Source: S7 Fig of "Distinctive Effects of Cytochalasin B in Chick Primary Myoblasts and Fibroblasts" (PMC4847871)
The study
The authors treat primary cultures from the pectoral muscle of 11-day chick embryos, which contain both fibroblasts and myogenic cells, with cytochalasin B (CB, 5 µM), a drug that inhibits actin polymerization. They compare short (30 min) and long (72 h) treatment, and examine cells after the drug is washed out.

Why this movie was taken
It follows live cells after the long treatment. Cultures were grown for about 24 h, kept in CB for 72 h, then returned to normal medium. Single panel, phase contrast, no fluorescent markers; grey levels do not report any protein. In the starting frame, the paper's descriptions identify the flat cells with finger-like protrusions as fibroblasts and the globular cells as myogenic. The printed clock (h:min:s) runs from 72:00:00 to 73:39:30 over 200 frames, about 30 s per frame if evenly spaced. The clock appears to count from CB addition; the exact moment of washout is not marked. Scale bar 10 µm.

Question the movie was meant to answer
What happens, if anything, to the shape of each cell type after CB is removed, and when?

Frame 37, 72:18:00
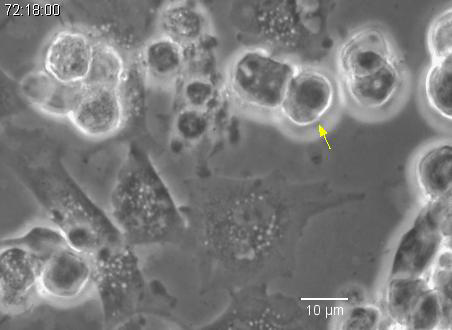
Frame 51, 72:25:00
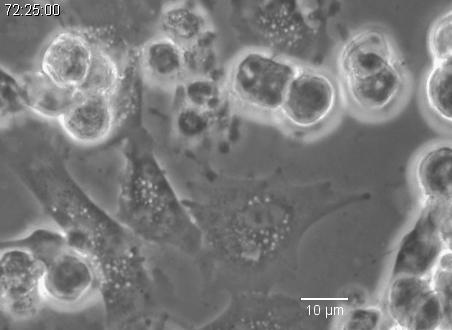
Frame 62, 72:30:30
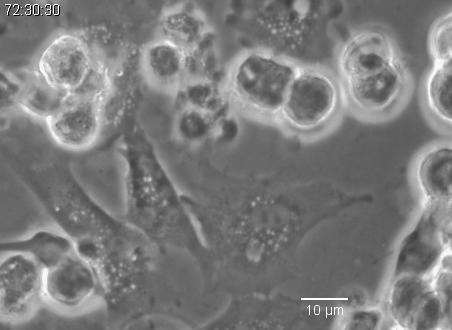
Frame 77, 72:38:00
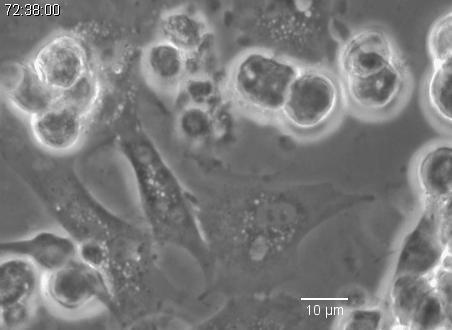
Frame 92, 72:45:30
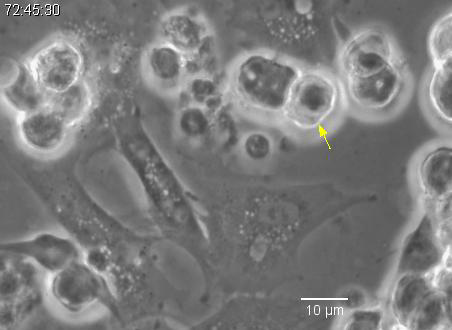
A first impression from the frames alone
Contractile interior pulls away from an almost unchanged round outline. At 72:45:30 the dark interior is a compact core inside a broad pale rim, while the outer outline stays round and near its relaxed size. At 72:45:00 the interior fills the cell. Established knowledge: myofibrils normally transmit shortening to the surface through costameres and terminal anchors. Inference: after 72 h in CB the sarcomeres still shorten, but their lateral coupling to the cortex may be weak or lost, so contraction compacts cytoplasm instead of shortening the cell. This could help explain why working contraction does not restore shape. Alternative: the cell briefly becomes taller and its phase optics change without real separation.

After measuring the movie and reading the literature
Rounded muscle cells twitch inside a steady outline
After three days in an actin-blocking drug, a few rounded muscle cells twitch so that the dark interior shrinks for a single video frame while the visible free edge moves on average by less than a quarter of a micron, but the movie cannot tell whether the interior really pulls away from the surface or the cell briefly changes height.

What cannot be tested comes first. There is no depth information, no membrane or myofibril label in the live cells, and no movie of an untreated contracting myotube. Whether the drug loosened the link between myofibrils and surface is therefore open.

The observation itself holds. A muscle cell normally shortens because its myofibrils pull on the surface. In the arrowed globe, frames 28 and 92 show the dark interior reduced to a core inside a pale ring, recovering in the next frame. Across 18 events chosen by ring brightening, the dark area falls in 18, but by about 55-60% in only four and by 2-20% in most. Background is unchanged. The tracked free outline, about 205 of 360 degrees, keeps its sector area within 2.6%.

It recurs in three other globes, so in 4 of 5 twitching globes examined; the two-lobed neighbour twitches without a core. Outline position could be measured in three of the four.

The outline is not wholly still. The central rim moves inward by 0.1-0.7 px in 16 of 18 events, with a local dent of about 1 px, 0.24 um. That is small but counts against complete uncoupling.

A taller cell is the strongest optical rival. In the central globe the outside halo brightens in 18 of 18 events and follows the ring. Yet it falls in 8 of 8 events in the lower-right globe, is mixed at the right edge, and rises in 6 of 6 in the two-lobed cell without a core. The halo is thus no reliable sign of height. Internal edges within the ring argue against optics alone. Whole-field defocus did not imitate the pattern, but that does not test a taller cell.

The source paper offers a simple structural reason. It says these cells contract, and Fig 5G-I shows myofibrils ringed around nuclei, inside a border carrying paxillin. Most of the surface is unattached. Such an inner layer could tighten this way without any lost link. Other fixed globes have sarcomere proteins near the border, so this layout is not universal.

I favour contraction of an internal layer, with optical contribution (60%); a mainly optical change has 25%, drug-caused uncoupling 12%. The paper reports twitching and static layout, not the twitch geometry in what I read. Membrane-sarcomere separation is known under suction in adult fibres (PMC8416993). What remains new is a measured pattern in a few cells. Live z-stacks with membrane and alpha-actinin labels, beside untreated myotubes, would decide.

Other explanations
1. CB-caused loss of lateral coupling (first reader): about 12%. For: strong core change with sector area within 2.6%; adhesion clusters outside myofibrils in Fig 5. Against: rim moves inward in 16 of 18 central events and dents locally by 1-2 px; the touching neighbour shifts 0.2-0.6 px at frames 28, 32 (near limit; similar values at 82, 89 are contaminated by line artefact, and most other events show none); no untreated comparison, so 'lost' is untested. A normal myofibril-poor outer zone gives the same picture. 'Explains why contraction does not restore shape' is untested.
2. Lens/height change with membrane and myofibrils moving together: about 25%. For: halo in the central and lower-left cells; ring becomes brighter than background (109 to 157; background 104). Against: inner edges and granular texture within the ring at frames 28, 92; focus drift in frames 2-22 made no compact core, though that is a whole-field defocus, not a taller cell; halo falls 8/8 in the lower-right globe, next to other bright structures.
3. Focus, exposure, splice or compression artefact: about 3%. Background unchanged; globes mostly fire in different frames, although central and right-edge coincide at frame 42.

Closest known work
PMC4847871 (source, opened): same cells; contraction and static core myofibrils reported; twitch geometry not found. It is the nearest.
PMC8416993 (opened, passages around search words): suction separates sarcolemma from sarcomeres, at lower pressure without desmin, and cites a wider membrane-myofibril gap in desmin-null fibres; same idea of membrane-myofibril separation, but in adult mouse fibres pulled from outside.
PMC8173222 (opened, passages): chick culture review listing cytochalasin B as inhibitor; no twitch geometry.
PMC4482443 (search listing only, not opened): talin loss and retracted myofibrils in fly heart.
Left as new: only the measured core-against-outline pattern during twitches in CB-rounded cells. Openly licensed text only; older cytochalasin and myoball literature was not reachable. (The extra id in my first draft was an error and is withdrawn.)

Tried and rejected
Threshold rim detection failed because the halo joins the rim. Ridge tracking with a fixed centre jumped at frame 28 in the central cell and in the lower-right globe (-9 px), so those values are not used as motion. Line-pattern frames gave no sub-frame timing: both line sets have equal brightness. Halo brightening as a general sign of height was rejected after the other globes disagreed. The S1 twitch scan was uninformative. Frames before 24 were excluded for focus drift and a jump at 23.

